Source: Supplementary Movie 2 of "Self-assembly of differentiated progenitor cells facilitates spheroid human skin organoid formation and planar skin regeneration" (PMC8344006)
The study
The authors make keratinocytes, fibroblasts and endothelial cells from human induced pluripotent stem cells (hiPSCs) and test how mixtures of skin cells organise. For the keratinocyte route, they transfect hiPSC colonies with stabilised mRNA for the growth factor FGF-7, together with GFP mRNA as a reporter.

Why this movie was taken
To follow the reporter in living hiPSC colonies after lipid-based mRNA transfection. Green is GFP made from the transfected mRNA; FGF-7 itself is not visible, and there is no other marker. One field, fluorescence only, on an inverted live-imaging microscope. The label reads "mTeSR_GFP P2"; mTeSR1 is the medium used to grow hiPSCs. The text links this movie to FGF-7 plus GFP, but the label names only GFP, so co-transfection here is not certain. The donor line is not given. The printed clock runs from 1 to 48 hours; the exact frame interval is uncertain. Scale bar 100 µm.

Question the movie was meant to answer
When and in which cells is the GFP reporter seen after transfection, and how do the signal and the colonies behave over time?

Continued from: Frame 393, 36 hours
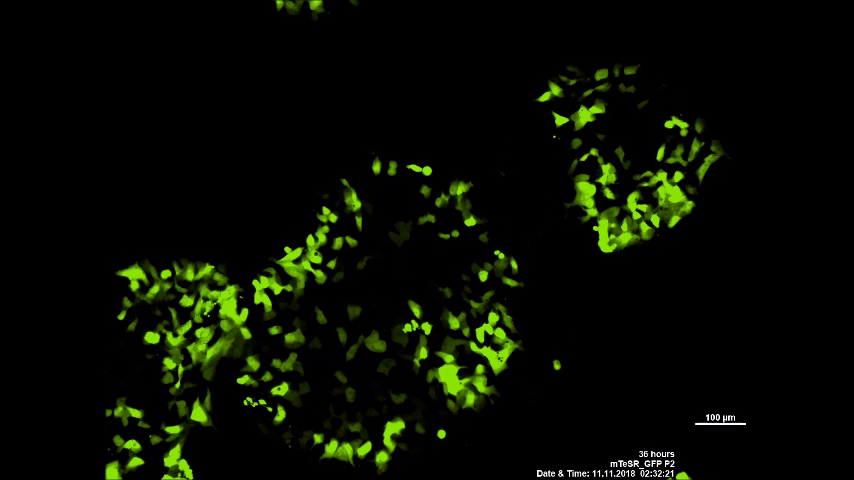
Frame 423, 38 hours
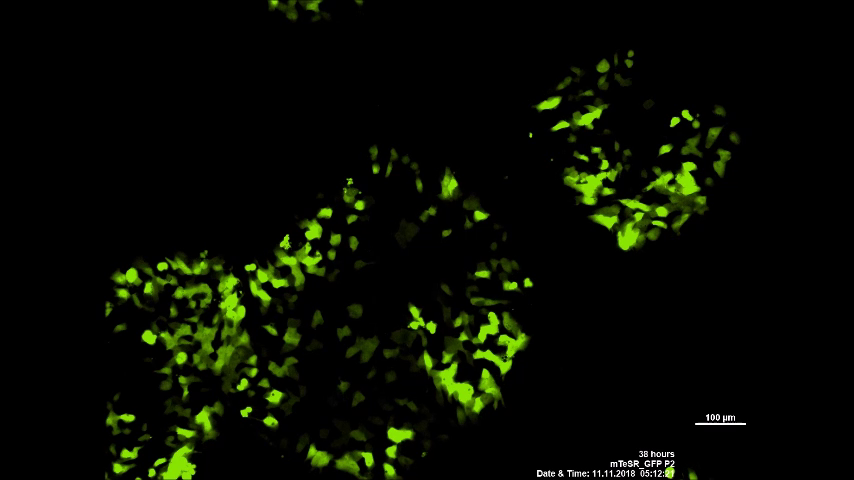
The detached hiPSC is now dying, about six hours after leaving its colony. It stays almost in place and keeps its compact outline while its GFP dims from about 03:22, becomes barely visible by about 04:00 and is gone by about 04:42. That fits GFP leaking through a failing membrane better than drift, though defocus is possible. Single hiPSCs are known to die readily without neighbours. A round cell at the largest colony's lower-right rim vanishes faster, by 03:22.

Attached cells also fail: a spread cell on that colony's right rim becomes knobbly by 02:52 and stays a compact lobed body, while an elongated upper-left cell gives way to small bodies from about 03:52, probably apoptosis.

The right-hand colony draws its blunt base into a rounded tip, probably through contraction, and the join between the left and largest colonies holds. The GFP pulse is now waning: after a plateau lasting more than half a day, the field-wide signal drops by several percent. The positive area scarcely shrinks and many cells at the colony tops look dimmer, so mRNA decay, spreading and division probably account for more of it than cell loss.

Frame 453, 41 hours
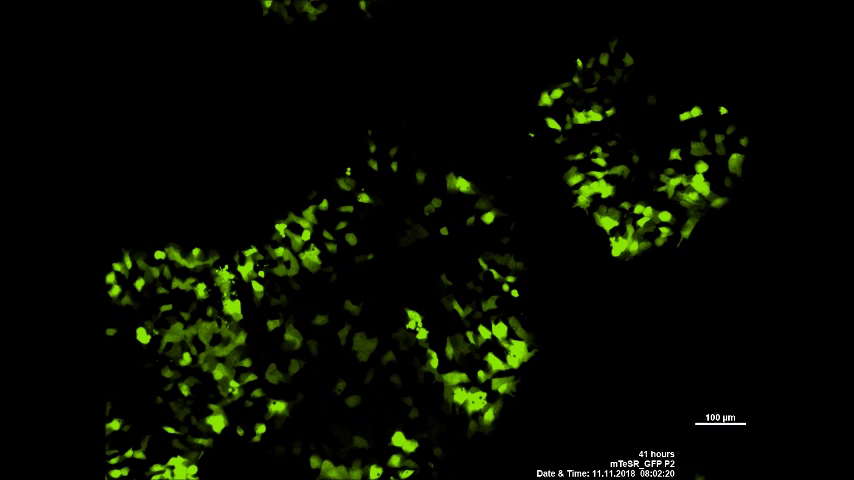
The hiPSCs are dying in a cluster where the left and largest colonies meet, yet the epithelial bridge survives. Small GFP-filled bodies scatter below a large bright cell in the junction's column from about 06:22, a second set appears just across the junction by 07:32, and the column's upper part is broken into small bodies by 08:02. Apoptosis is the likely cause. Crowding or tension at the join could contribute, although strong expressers, whose deaths are easiest to see, are also concentrated here. The knobbly upper-left rim cell persists, so dying cells are not extruded or cleared promptly.

In the largest colony's lower-right rim, broad bright cells become more compact and separate, probably through contraction, while the right-hand colony's base extends slightly and a rim cell beside it draws out a point.

The GFP decline continues: the field-wide signal falls by roughly another 6%, the saturated share of the positive area is under half its peak, and the uppermost colony is dimmer, partly because it is leaving the field. mRNA decay, division and loss of bright cells probably all contribute, but GFP remains widespread.

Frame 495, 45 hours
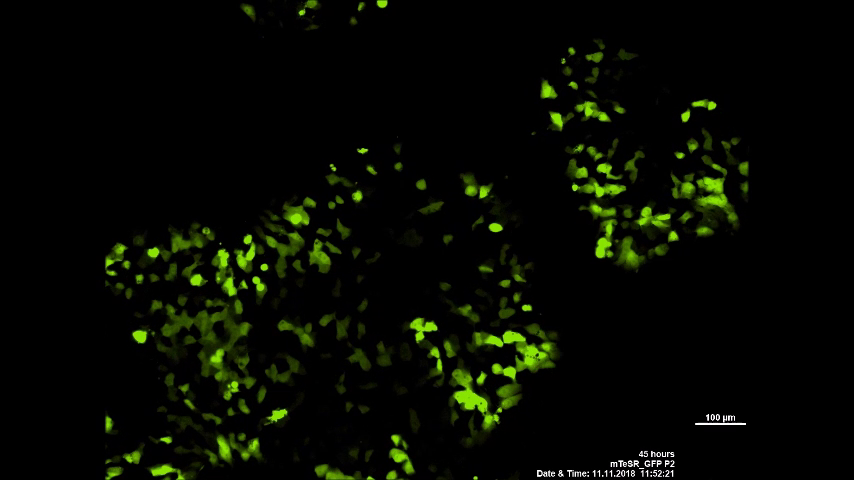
The hiPSC colonies are now advancing at several free edges while GFP thins out among their cells. The largest colony's lower-right rim moves outward roughly 45 µm, gradually and without pulling back as earlier short-lived protrusions did, and the left colony's top rises by about 40 µm. At about 10 µm per hour, both edges outpace the 3-4 µm per hour they averaged over much of the previous day. Opposite directions exclude stage drift, so spreading, migration and growth probably outweigh contraction here. The bridge between the two colonies holds, and its column of fragments has thinned.

At the right-hand colony's base, a bright cell pulls in to a lobed body by 08:42 and stays lobed for three hours. That is too long for an ordinary mitosis, but it neither scatters nor fades, so its fate is open. Its neighbours spread into a broad, ragged-edged skirt, suggesting active lamellipodia. The thin process beside them withdraws early.

The GFP decline steepens, with the field-wide signal down about 12% in under four hours and many interior and upper cells dimmer. mRNA loss and dilution by division and spreading probably contribute, but strong expressers remain.

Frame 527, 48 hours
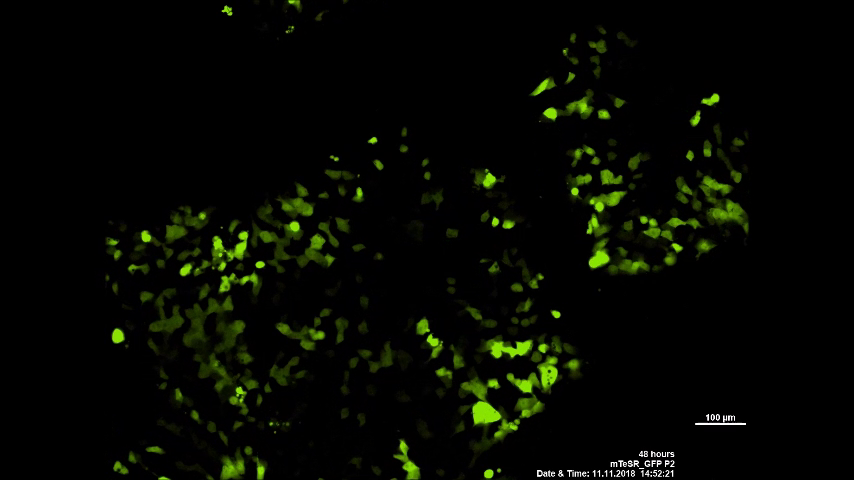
The hiPSC colonies end the movie still spreading, dividing and losing cells while GFP thins out. The largest colony's right tip advances roughly 40 µm as the left colony's top rises and its left-side cells shift left, so outward migration and growth continue. Near the largest colony's upper-right rim, a bright oval cell becomes two side-by-side bodies at 12:12 that remain as a pair to the end, which fits division.

Death continues: low in the largest colony a bright lobed cell breaks into small bodies by 12:12 and its debris thins to a few specks by the end, a lobed cell deep in that colony breaks into small bodies from about 13:52, and a round cell at the uppermost colony fragments by 14:22, probably by apoptosis. A bright right-rim cell rounds while its dark vacuole-like spots enlarge, suggesting swelling or fused endosomal compartments, but it stays intact. The right-hand colony's lobed base cell becomes smooth and compact, so its death is not supported.

Many survivors are dimmer, and the field-wide signal has fallen to about two-thirds of its plateau, yet GFP remains widespread at 48 hours: the pulse is waning, not over.

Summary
Human iPSCs translate lipid-delivered GFP mRNA in the cytoplasm, so GFP rises and falls with message supply, protein stability and dilution. In the first image (clock 0, 14:22) only about a dozen cells are barely positive, both inside the colonies and at their rims. Over two hours the signal spreads to a mosaic brightest at the rims. GFP climbs steadily until about 22 hours, holds a plateau to about 36 hours, and by 48 hours falls to about two-thirds of it. The saturated share already drops from about 24-26 hours while the positive area grows, so brightness per cell probably declines before the total does, through mRNA decay, division and spreading.

Meanwhile, the colonies behave as cohesive, motile epithelia. Two right-hand colonies touch by about 6 hours, despite a cell fragmenting at the join. Colonies round up around 14 hours, then alternate between protrusion and retraction, probably balancing lamellipodial traction against actomyosin tension, while their overall footprint keeps growing. The left and largest colonies join at about 33 hours, and their free edges advance faster from about 41 hours. Individual cells appear to divide or die throughout, including an isolated cell that fragments at about 10–11 hours, but the colonies survive and expand.

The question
The movie answers much of the question. Recording starts when GFP is barely detectable, and the signal then rises for about 22 hours, plateaus to about 36 and is weaker but widespread at 48. The earliest positives include interior cells, but rim cells soon dominate; many fainter interior cells become visible later. Colonies remodel, merge and spread despite scattered deaths.

The interval from transfection to onset is unknown, because the clock counts from the first image, and saturation blurs the true peak. The end of expression lies beyond the movie. Without a marker for all cells, transfection efficiency and total growth cannot be measured, and cells entering or leaving the field affect the totals. Co-transfection is uncertain, so the movie shows neither FGF-7 delivery nor keratinocyte differentiation.

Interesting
First, rim cells come to express GFP most strongly. Feeder-free pluripotent colonies elsewhere were also transfected only at their less dense margins (PMC4876534), so crowding probably limits uptake inside; whether tight junctions shield interior cells is a guess. Labelled mRNA, a nuclear stain and brief junction opening with a calcium chelator would separate uptake from translation.

Second, bright cells are lost in two ways for two days: some fragment into GFP-filled debris that can persist for hours, while several rounded cells dim in place over about 20 to 90 minutes, as if their membranes leak. Lipid or RNA-sensing stress could contribute, but bright deaths are easiest to see, so a dose link is only a guess. Caspase, membrane-permeability and all-cell markers, with lipid-only and untransfected controls, would test it.

Third, colony expansion runs through the whole movie beneath reversible protrusions, and two edges of the joined left and largest colonies speed up from about 3–4 to 10 µm per hour or more after about 41 hours, as GFP wanes. Growth, recovery from transfection or changing adhesion could explain this; the link to waning GFP may be coincidence. Compare GFP-only, FGF-7 plus GFP and mock-transfected colonies, using actin and E-cadherin reporters and mild myosin inhibition.

